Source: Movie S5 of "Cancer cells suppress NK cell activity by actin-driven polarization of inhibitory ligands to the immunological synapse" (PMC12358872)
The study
The authors mix human breast cancer cells with natural killer (NK) cells and examine the actin cytoskeleton of the cancer cell where the two cells touch (the immunological synapse), and how it relates to the NK cell attack.

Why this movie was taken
It is one of several live confocal recordings of single target cells with primary NK cells from healthy donors. Target cells are MDA-MB-231 expressing Emerald-LifeAct (green, F-actin). NK cells are labelled with CMRA (red) and were added at the start of recording. The medium contains SYTOX Blue (cyan), a dead-cell stain. Left panel: merged colours over what appears to be a transmitted-light image. Right panel: F-actin signal alone in pseudocolour. Cells were kept at 37 °C. No drug treatment is stated. Frame interval and scale are not given; no clock or scale bar is visible in the frames seen.

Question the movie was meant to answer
How does F-actin in the target cell behave around contact with an NK cell, and what is the state of the target cell over time?

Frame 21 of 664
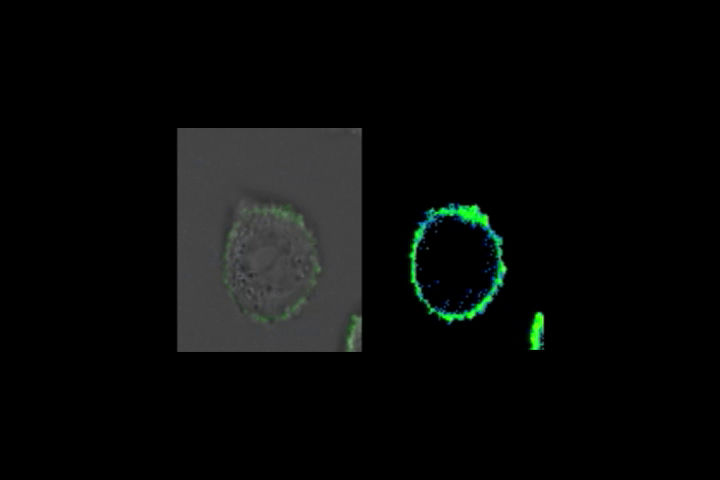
This MDA-MB-231 breast cancer cell is alive and not yet engaged by an NK cell: no CMRA-labelled cell touches it, and no SYTOX Blue, which enters only when the plasma membrane fails, marks its nucleus. Emerald-LifeAct places most of its F-actin in a thin cortex under the membrane, the actin-myosin shell that sets cell tension and shape. The cell is rounded, probably because it is weakly spread or the optical section lies above its base, and small ruffles or microvillus-like projections roughen its edge. The interior, with its nucleus and granular cytoplasm, has little detectable F-actin in this plane. The cortex is already uneven, with a thicker patch on one shoulder; with no NK cell visible there, this is probably local ruffling and sets the baseline for judging any later accumulation. Part of a second LifeAct-positive cell lies nearby.

In other work, NK cells bind a target, weigh activating against inhibitory signals, and polarise lytic granules to the synapse, releasing perforin and granzymes. Perforin pores admit granzymes, which trigger apoptosis. Some tumour cells gather actin at the synapse and survive more often. The recording can test whether this target's cortex reorganises at contact, and whether its membrane then stays intact.

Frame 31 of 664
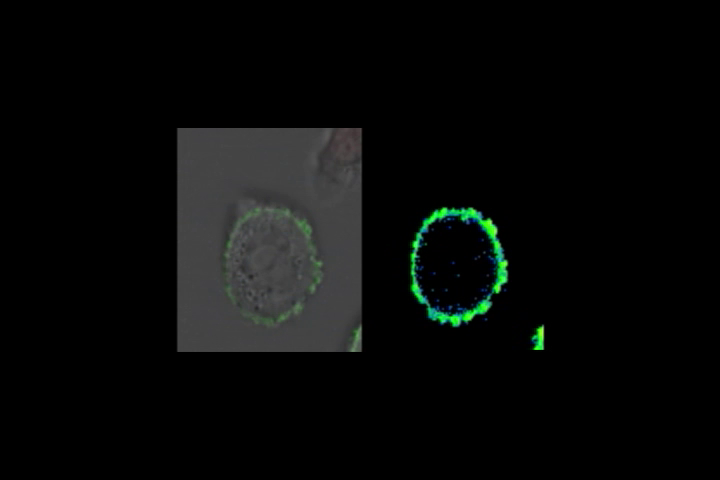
An NK cell has come close to the target but has not visibly touched it. Its CMRA-labelled body lies beyond the target's upper shoulder, and a granular, CMRA-poor part with a faint thin margin extends toward the tumour cell. This is probably the leading lamella of a migrating NK cell, too thin to hold much cytoplasmic dye, although a second, unlabelled cell is possible.

The target's cortex remodels without visible contact. The broad F-actin patch near the top has broken up, and smaller clumps now stud much of the rim, one of them on the shoulder facing the NK cell. This supports the earlier reading of local ruffling, in which actin assembles and disassembles at shifting sites. Because clumps also lie on the far side, the facing one is not evidence of a synaptic response. No SYTOX Blue marks the nucleus, so the membrane still appears intact. The neighbouring LifeAct-positive cell has withdrawn or shifted slightly.

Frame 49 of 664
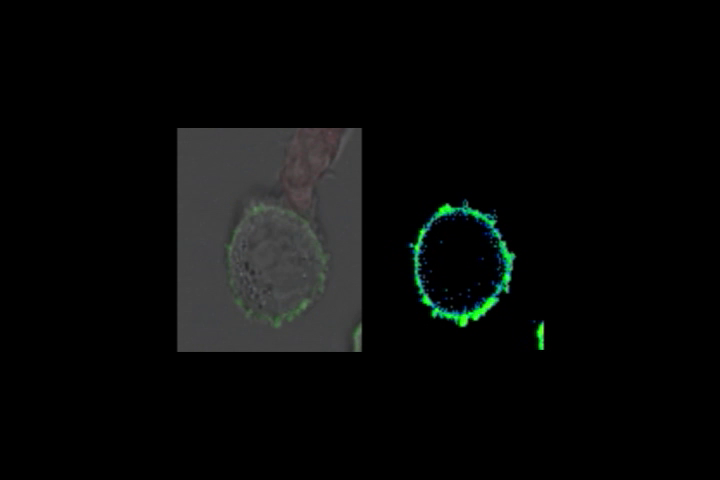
The NK cell has now reached the target. It first sent a thin, granular, CMRA-poor process to the top of the tumour cell, and its CMRA-labelled body then followed, so that its tapered tip now meets the upper shoulder. Because process and body are continuous, a leading extension of one migrating NK cell is now more likely than a second, unlabelled cell. Its elongated shape suggests it is still crawling or probing; a firm synapse usually flattens and widens, but a single plane cannot show whether adhesion is established.

The target has not gathered F-actin at the contact. The earlier clump on that shoulder has dispersed into a thinner cortex with faint projections, while the thickest LifeAct patches lie at the far pole. Ongoing ruffle turnover could explain this, so local clearing in response to the NK cell is only a guess. No SYTOX Blue marks the nucleus, so the membrane still appears intact.

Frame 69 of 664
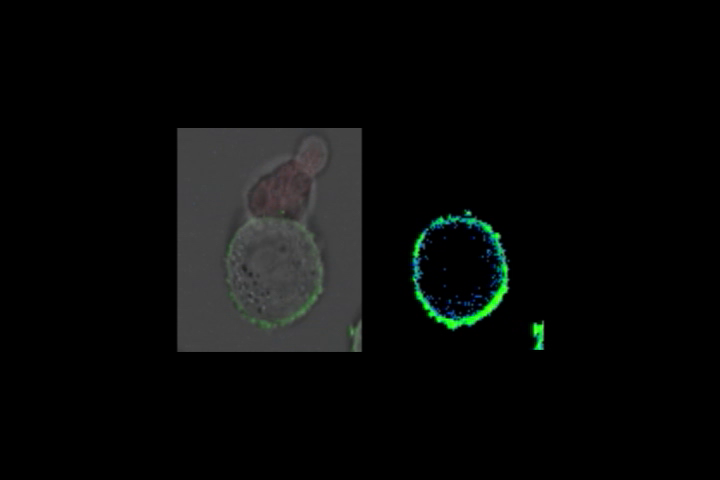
The NK cell has changed from probing to a firm-looking conjugate, probably an early immunological synapse. Its elongated body first shortened into a compact shape at the tip of the target, then spread into a broad base across the target's top, which has flattened beneath it. A rounded, weakly CMRA-labelled knob trails on the side away from the target; this is probably a uropod, the rear of a polarised lymphocyte, although a second small cell is possible.

The target's F-actin is not accumulating at the interface. Clumps present there as the NK cell rounded up gave way to a thin, patchy cortex as contact widened, while LifeAct merged into a thick, smoother crescent at the opposite pole. Contact-induced clearing is now more plausible, but the far pole was already actin-rich. One LifeAct speck lies just on the NK side, perhaps a target microvillus or a torn fragment. No SYTOX Blue enters the target, so any attack has not yet visibly breached its membrane.

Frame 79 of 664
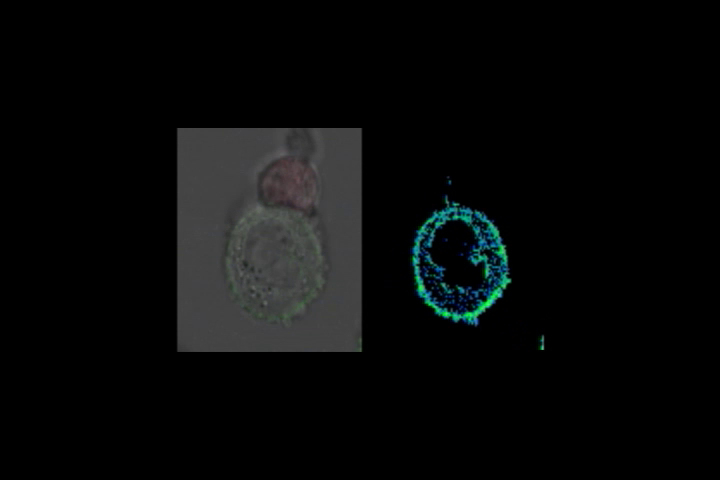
The target has abruptly redistributed its actin reporter, the first whole-cell change since the NK cell attached. Within one recorded step, the thick far-pole crescent thins and LifeAct appears throughout the cytoplasm, outlining an indented dark space that is probably the nucleus, with stronger signal along parts of its edge. One guess is a calcium surge, perhaps through perforin pores: in other cells, calcium influx activates the formin INF2, which builds actin around the nucleus while the cortex loses it. Reporter freed by cortical disassembly, or a focus shift, could look similar.

The NK cell has rounded but keeps a broad contact, as an engaged, no longer crawling killer might. The trailing knob now lacks detectable CMRA, making a uropod less certain. A thin, broken LifeAct strand rises along the NK cell's flank, perhaps a stretched target microvillus or tether. F-actin still does not concentrate at the synapse, and without SYTOX Blue in the nucleus, there is no sign of gross membrane failure.

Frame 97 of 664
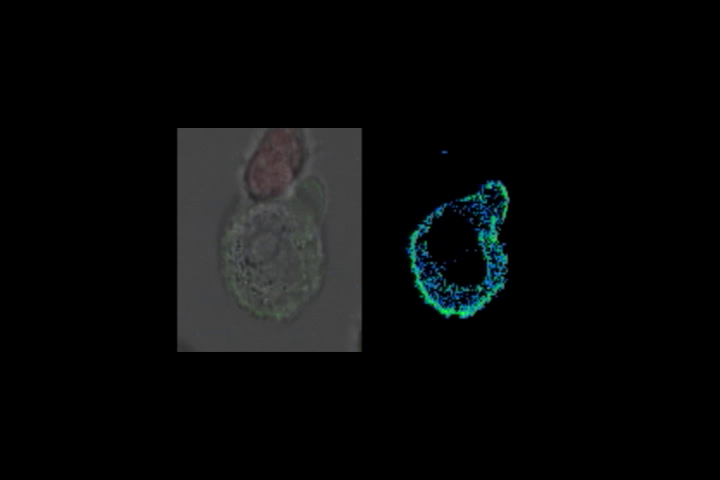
The target has begun to leak and to bleb beside the synapse, the first direct sign of injury. LifeAct at the contact first thins and breaks into gaps; then, within one recorded step, a smooth, organelle-poor bulge emerges on the adjacent shoulder, and a faint SYTOX Blue tint rises in the nucleus above the flat level of every earlier step. The dye appears only five steps after the NK body touched the target, so a perforin hit is its likeliest cause, although perforin itself is not imaged and the tint is still weak.

Blebs form where the membrane tears from its cortex or the cortex fails, letting pressurised cytoplasm push outward. Here LifeAct outlines the bulge, perhaps a reassembling cortex, while stronger signal at its neck could be the old one. Calcium entering through the damaged membrane or early caspase activation of ROCK, which raises myosin contraction, could both drive it. A local pull is another possibility for the bleb, since the NK cell has lengthened and its contact has narrowed, but would less easily explain dye in the nucleus. The cytoplasmic LifeAct persists, making a passing focus shift less likely as its cause.

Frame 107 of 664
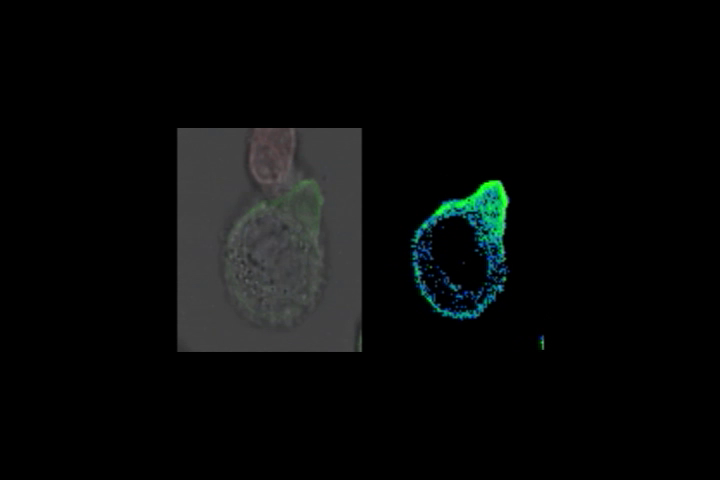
The target now concentrates F-actin on its NK-facing side, reversing its earlier polarity, while its membrane is already leaking. In one abrupt recorded step, LifeAct intensifies along the cortex beneath the NK cell and through the bleb, while the far-pole cortex and much of the cytoplasmic signal fade. The bleb changes from a smooth dome to an angular, straight-sided protrusion with a strong LifeAct rim, which suggests that actin has rebuilt a tension-bearing cortex there. Organelle-free cytoplasm could hold more unbound reporter, but that would not explain the bright rim.

The faint SYTOX Blue tint stays in the nucleus, slightly stronger than in the last step, so it was not a one-step flicker. The target can therefore still assemble and polarise actin after dye has begun to enter, and the injury is not yet clearly irreversible. In other cells, calcium-triggered actin redistribution reverses within about two minutes and also follows mechanical perforation of the membrane (PMC5140269), and local damage can recruit repair actin; either could apply here.

The NK cell's body has drawn back, leaving only a narrow, pale bridge, so the buildup may reflect recovery or pulling as well as a synaptic response.

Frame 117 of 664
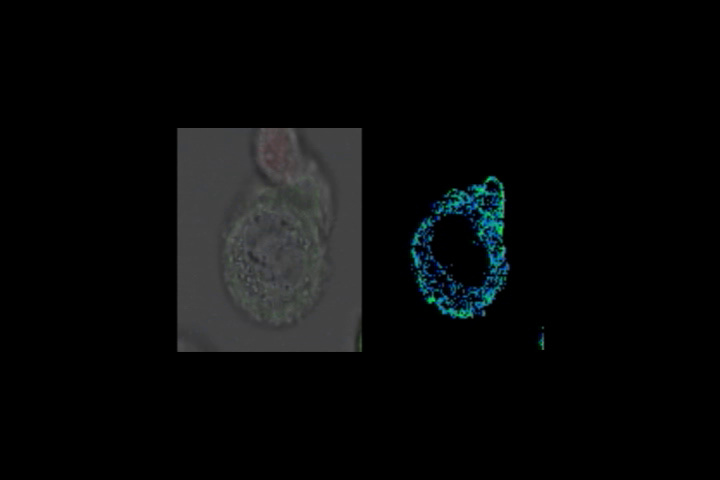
The target has lost the F-actin polarity it had just built, and its cortex now looks weak all round. Within one recorded step, the strong LifeAct rim beneath the NK cell and around the protrusion gives way to a thin, broken edge, while reporter rises in the far-side cytoplasm around the dark, probably nuclear, space. Bleaching alone would not raise signal there. The actin buildup was therefore transient. This second redistribution resembles the first, so a repeated calcium rise, perhaps from another perforin hit, is possible; cortical disassembly or a focus shift are alternatives.

The NK cell has not disengaged, as its retreat suggested: its compact, CMRA-bright body again meets the top of the target. A smooth, pale bulge now extends beyond the target's LifeAct-marked shoulder. It could be membrane lifted from the weakened cortex, or a CMRA-poor NK lamella spreading over the target. The nucleus keeps its faint SYTOX Blue tint without clear further rise, as a small or partly resealed leak might produce.

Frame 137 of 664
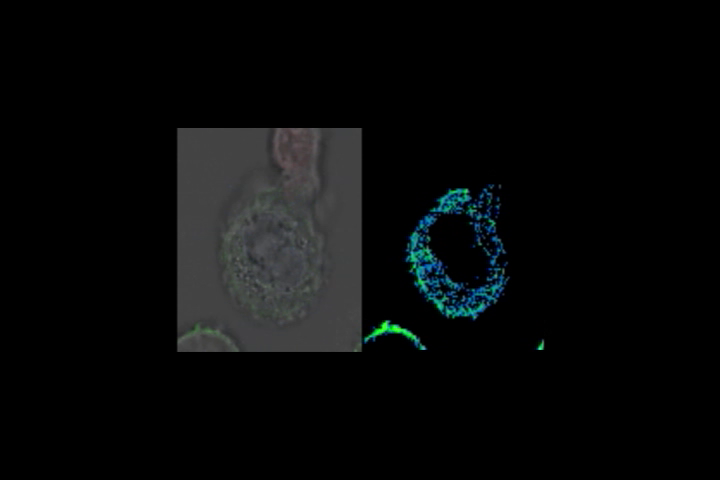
The target's membrane leak is growing while the NK cell moves along its surface and keeps contact. Nuclear SYTOX Blue reaches about twice its level when it first appeared, with a weaker haze in the cytoplasm. In other targets, perforin doses that deliver granzymes without necrosis exclude propidium iodide and SYTOX Green (PMC3171411), so this early entry probably means heavier, lytic damage.

The NK body first becomes two-lobed, with the front lobe over the actin-rich shoulder, then lengthens, leaving a granular, CMRA-poor front against the target. The earlier pale bulge largely gives way to this front, which favours an NK lamella over lifted target membrane.

The target still assembles F-actin, but beside the contact. A LifeAct patch forms next to the NK cell, then broadens along the adjacent flank, while the protrusion loses its continuous rim and the cortex beneath the NK front becomes sparse. The opposite flank gains signal. Local clearing, perhaps from perforin damage or calcium-driven disassembly, could produce this; pulling or a tilted plane could too. A neighbouring cell entering the field has a bright, continuous cortex, so general bleaching is unlikely to explain the target's weak one, although expression may differ.

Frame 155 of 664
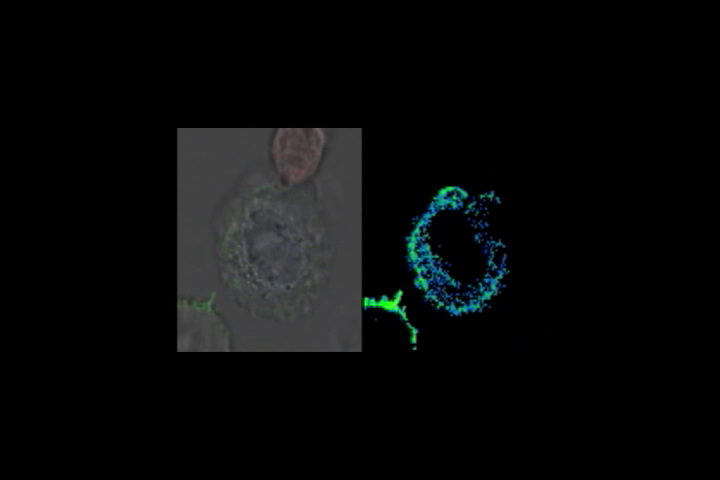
The NK cell is pulling in its leading front and reducing its grip to a small point, while the target takes up more dye and its cortex weakens further on one side. The granular, CMRA-poor front disappears in one recorded step, and the NK body compacts into a teardrop whose tip still touches the target between its actin-rich shoulder and the old protrusion. It may be detaching or repositioning.

With that front gone, a smooth, organelle-poor target region is exposed, so the bleb-like protrusion had persisted beneath it. LifeAct briefly forms a rim there, then scatters, suggesting that cortical rebuilding fails to hold. F-actin instead gathers along the opposite flank and shoulder, while the protrusion's side becomes sparse. Lasting cortical damage or calcium-driven disassembly could explain this, as could pulling or a tilted plane.

The neighbour edges closer and raises a LifeAct-rich spike, showing that actin assembly remains vigorous in a cell without visible NK contact; it also stays free of SYTOX Blue. In the target, SYTOX Blue tints the nucleus and, more weakly, the cytoplasm, so the membrane is still leaking as the NK cell loosens its hold.

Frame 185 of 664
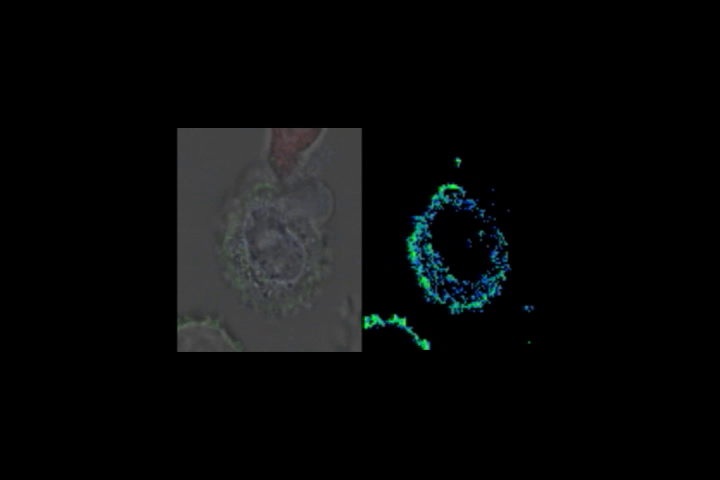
The target has pushed out a smooth, organelle-poor bleb beside the NK contact, and this time its actin does not visibly rebuild a cortex around it. LifeAct specks in the old protrusion fade first; then, in the last recorded step, the dome becomes distinct with almost no reporter along its edge. F-actin remains at its base and around the rest of the body, with a small bright arc on the other shoulder. The earlier bleb gained a LifeAct rim, so local actin repair may now be failing, though a very new bleb also lacks a cortex until actin reassembles.

SYTOX Blue in the nucleus is about three times its level at first entry, strongest along a nuclear margin that also sharpens, and it now faintly tints the new bleb. The dye's rise has slowed, but this bleb forms in a cell that has leaked for many steps, so water following ions through the damaged membrane may help inflate it.

The NK cell stretches away but keeps its tapered tip on the target, suggesting a tether that resists detachment. A LifeAct speck at its flank could be a pulled-off target fragment. The neighbour retracts its spike, a normal protrusion cycle.

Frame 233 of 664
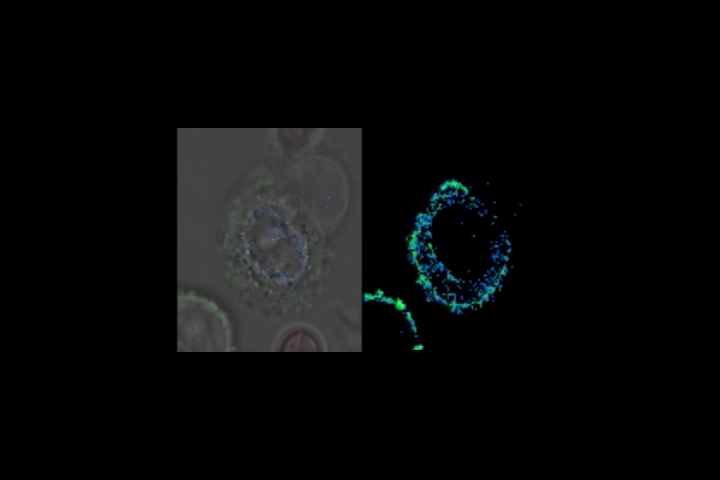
The leaking target is now swelling. The bleb beside the NK contact grows steadily into a balloon rivalling the nucleus in size. It gains no LifeAct rim and shows no retraction, so the newness of the bleb no longer explains its missing cortex. Ordinary blebs usually rebuild actin and retract; here, the damaged membrane is probably letting in ions and water, while a weakened actin cortex cannot resist the pressure.

The nucleus keeps its SYTOX Blue tint at nearly the same level and the balloon's interior is weakly tinted too, as expected if dye reaches cytoplasm that binds it poorly. In the last recorded step the tint breaks into bright specks along the nuclear margin and its average drops; because this happens in a single step, it is more likely a difference in that image than new dye entry. LifeAct still marks the far flank and opposite shoulder, though the reporter grows sparser overall, so the cell has not lost its whole actin network.

The NK cell blunts its tip and withdraws, leaving at most a thin, pale link, so swelling continues without a broad contact. A second NK cell arrives nearby without touching the target, while the neighbour raises and retracts another spike and keeps a strong cortex.

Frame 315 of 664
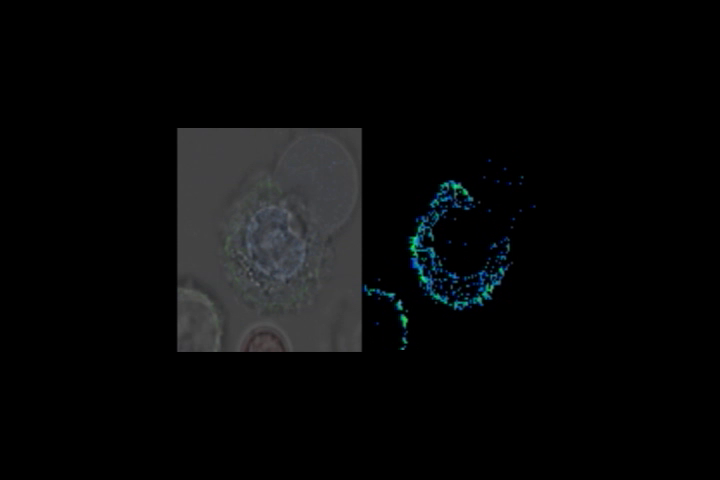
The target keeps swelling while its nucleus begins to contract. After the speckled step, SYTOX Blue again tints the whole nucleus smoothly and then deepens slowly, to about half again its earlier level; specks return for one step only, so they do not mark a stage of entry. Over the same steps the stained nucleus loses roughly a quarter of its area in the plane, its outline sharpens and a notch appears beside the balloon. Packing already stained chromatin more tightly could account for much of the deepening, so the leak need not be widening. The neighbour's nucleus stays unstained.

The balloon keeps enlarging and stays smooth and organelle-poor, with only scattered LifeAct specks. The cell body barely widens, so water probably collects where the membrane has lost cortical support, while the remaining cortex restrains the rest. LifeAct persists as an open crescent, its gap widening beside the balloon. Because unbound reporter might leak out, this may be residual F-actin, but it need not be turning over.

The attacking NK cell leaves early in this interval, and swelling continues without it, as expected if the lethal damage was already delivered. The second NK cell still does not touch the target.

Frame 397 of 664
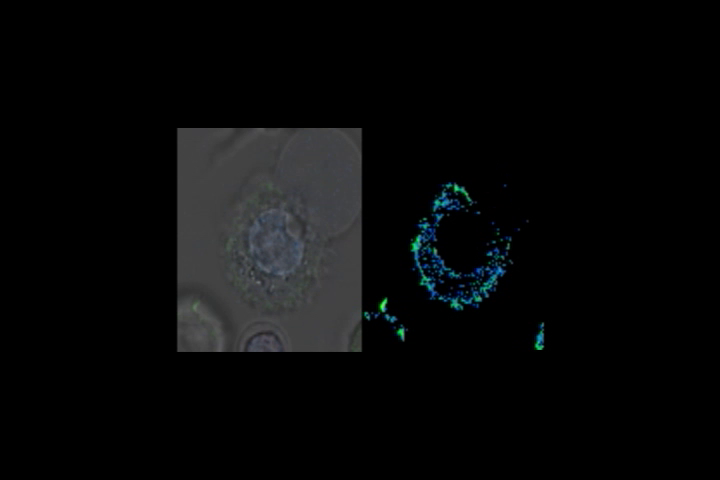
The target continues a slow terminal decline with no recovery of its barrier. SYTOX Blue in the nucleus deepens by roughly a quarter, while the nucleus shrinks further, losing about a sixth of its area in the plane, with a clear round pocket sharper at its notch; it does not fragment. Chromatin packing probably explains much of the deepening. Because dye entered with the first bleb, leakage secondary to apoptosis is less likely than lytic injury, although granzymes may act alongside it.

The balloon still enlarges modestly without an actin rim and reaches the edge of the imaged field, probably as water continues to enter. LifeAct keeps nearly the same open crescent, while the neighbour repeatedly shifts its cortical patches and finally raises a bright spike. This contrast favours a stabilised actin remnant in the target over an actively turning-over cortex, though speckle noise hides small changes.

A CMRA-labelled cell passes near the balloon and leaves, so continued NK contact is not needed. The second NK cell still does not touch the target; its tint shifts from CMRA toward SYTOX Blue, perhaps because it is itself losing membrane integrity, though a focus change is possible.

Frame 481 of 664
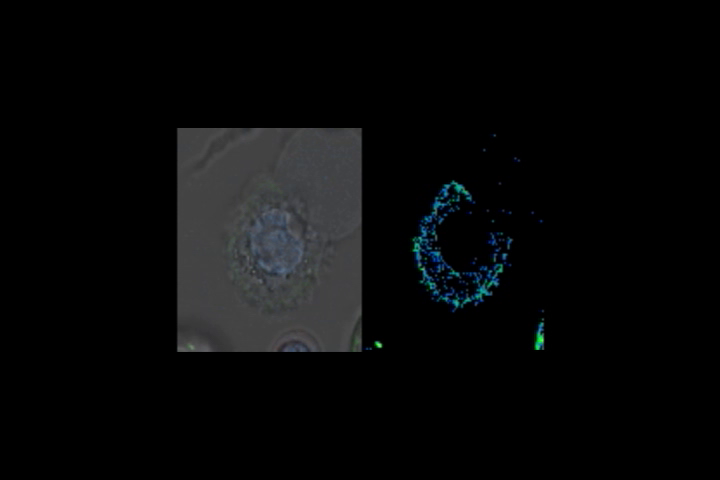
The target remains a permeable, dying cell whose visible shape has nearly stopped changing. The balloon's near edges hold still, probably because solutes have largely equilibrated across the leaky membrane, leaving little osmotic drive; its far edge lies outside the field, so slow growth there would be missed. It has not visibly burst. SYTOX Blue in the nucleus keeps deepening, by about a quarter over these steps, while nuclear area falls only slightly, so more dye is probably still binding. The patchier look and uneven outline in the last step may be a small focus shift or further chromatin condensation.

LifeAct keeps the same open crescent, but its brightest patches have faded slightly. With no patch shifting or spreading, this fits a stabilised actin remnant slowly losing filaments or reporter, although bleaching could contribute. The neighbour, by contrast, keeps relocating bright actin patches as it moves largely out of view.

A CMRA-labelled cell briefly appears beyond the balloon without visible effect. The second NK cell drifts sideways without touching the target, its interior still SYTOX-tinted within a CMRA-tinted rim, so its own membrane failure becomes somewhat more likely.

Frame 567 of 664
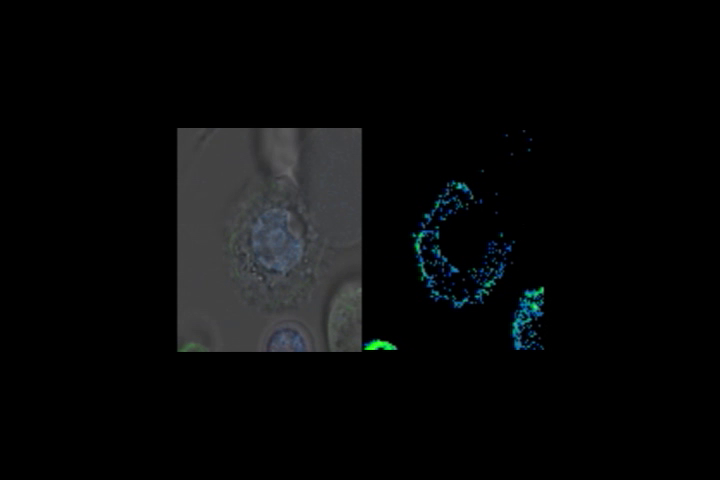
The target remains a permeable, dying cell with no sign of recovery. SYTOX Blue keeps deepening slowly in a nucleus that does not fragment but still contracts, by roughly a tenth of its area in the plane; its outline looks smoother again, so the unevenness of the last step was probably a focus change. The balloon persists without an actin rim; its fainter edge now reaches slightly farther, perhaps through slow swelling or relaxation. LifeAct keeps the same open crescent but becomes sparser, consistent with a decaying actin remnant, with bleaching possible.

An elongated cell without clear CMRA or LifeAct signal approaches the target's top, withdraws, then returns with its tapered tip apparently touching it. It may be a poorly labelled or out-of-focus NK cell probing the corpse; the target's actin does not respond.

A neighbouring tumour cell briefly forms a LifeAct-lined ring, possibly a bleb with a rebuilt cortex, while another moves in and shifts from a bright rim toward diffuse signal. The second NK cell's deeper SYTOX tint makes its own death likelier.

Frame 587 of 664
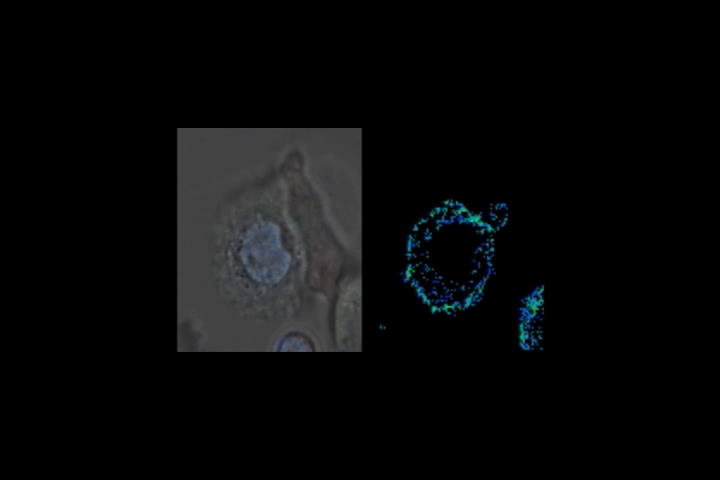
An NK cell now engages the dying target and mechanically disturbs it. The elongated cell that was touching its top now shows CMRA, which supports the guess that it was a poorly labelled NK cell. It first presses over the target's upper shoulder, then in the next recorded step stretches along the flank between cell body and balloon, probably crawling, with a knob-like rear trailing behind. The target body and its SYTOX-positive nucleus shift away from it.

As contact begins, LifeAct abruptly forms a bright, straight band with pointed spurs at the shoulder, and the open crescent closes into a sparse ring. The band then weakens, leaving a small ring-like piece on the NK side, perhaps a pulled fragment. In a permeable cell, dragging and folding of the remnant is likelier than a signalled synaptic response, but residual assembly or a changed plane could contribute. My earlier picture of a fixed remnant with a lasting gap was therefore too strong. Persistent SYTOX staining shows no recovery.

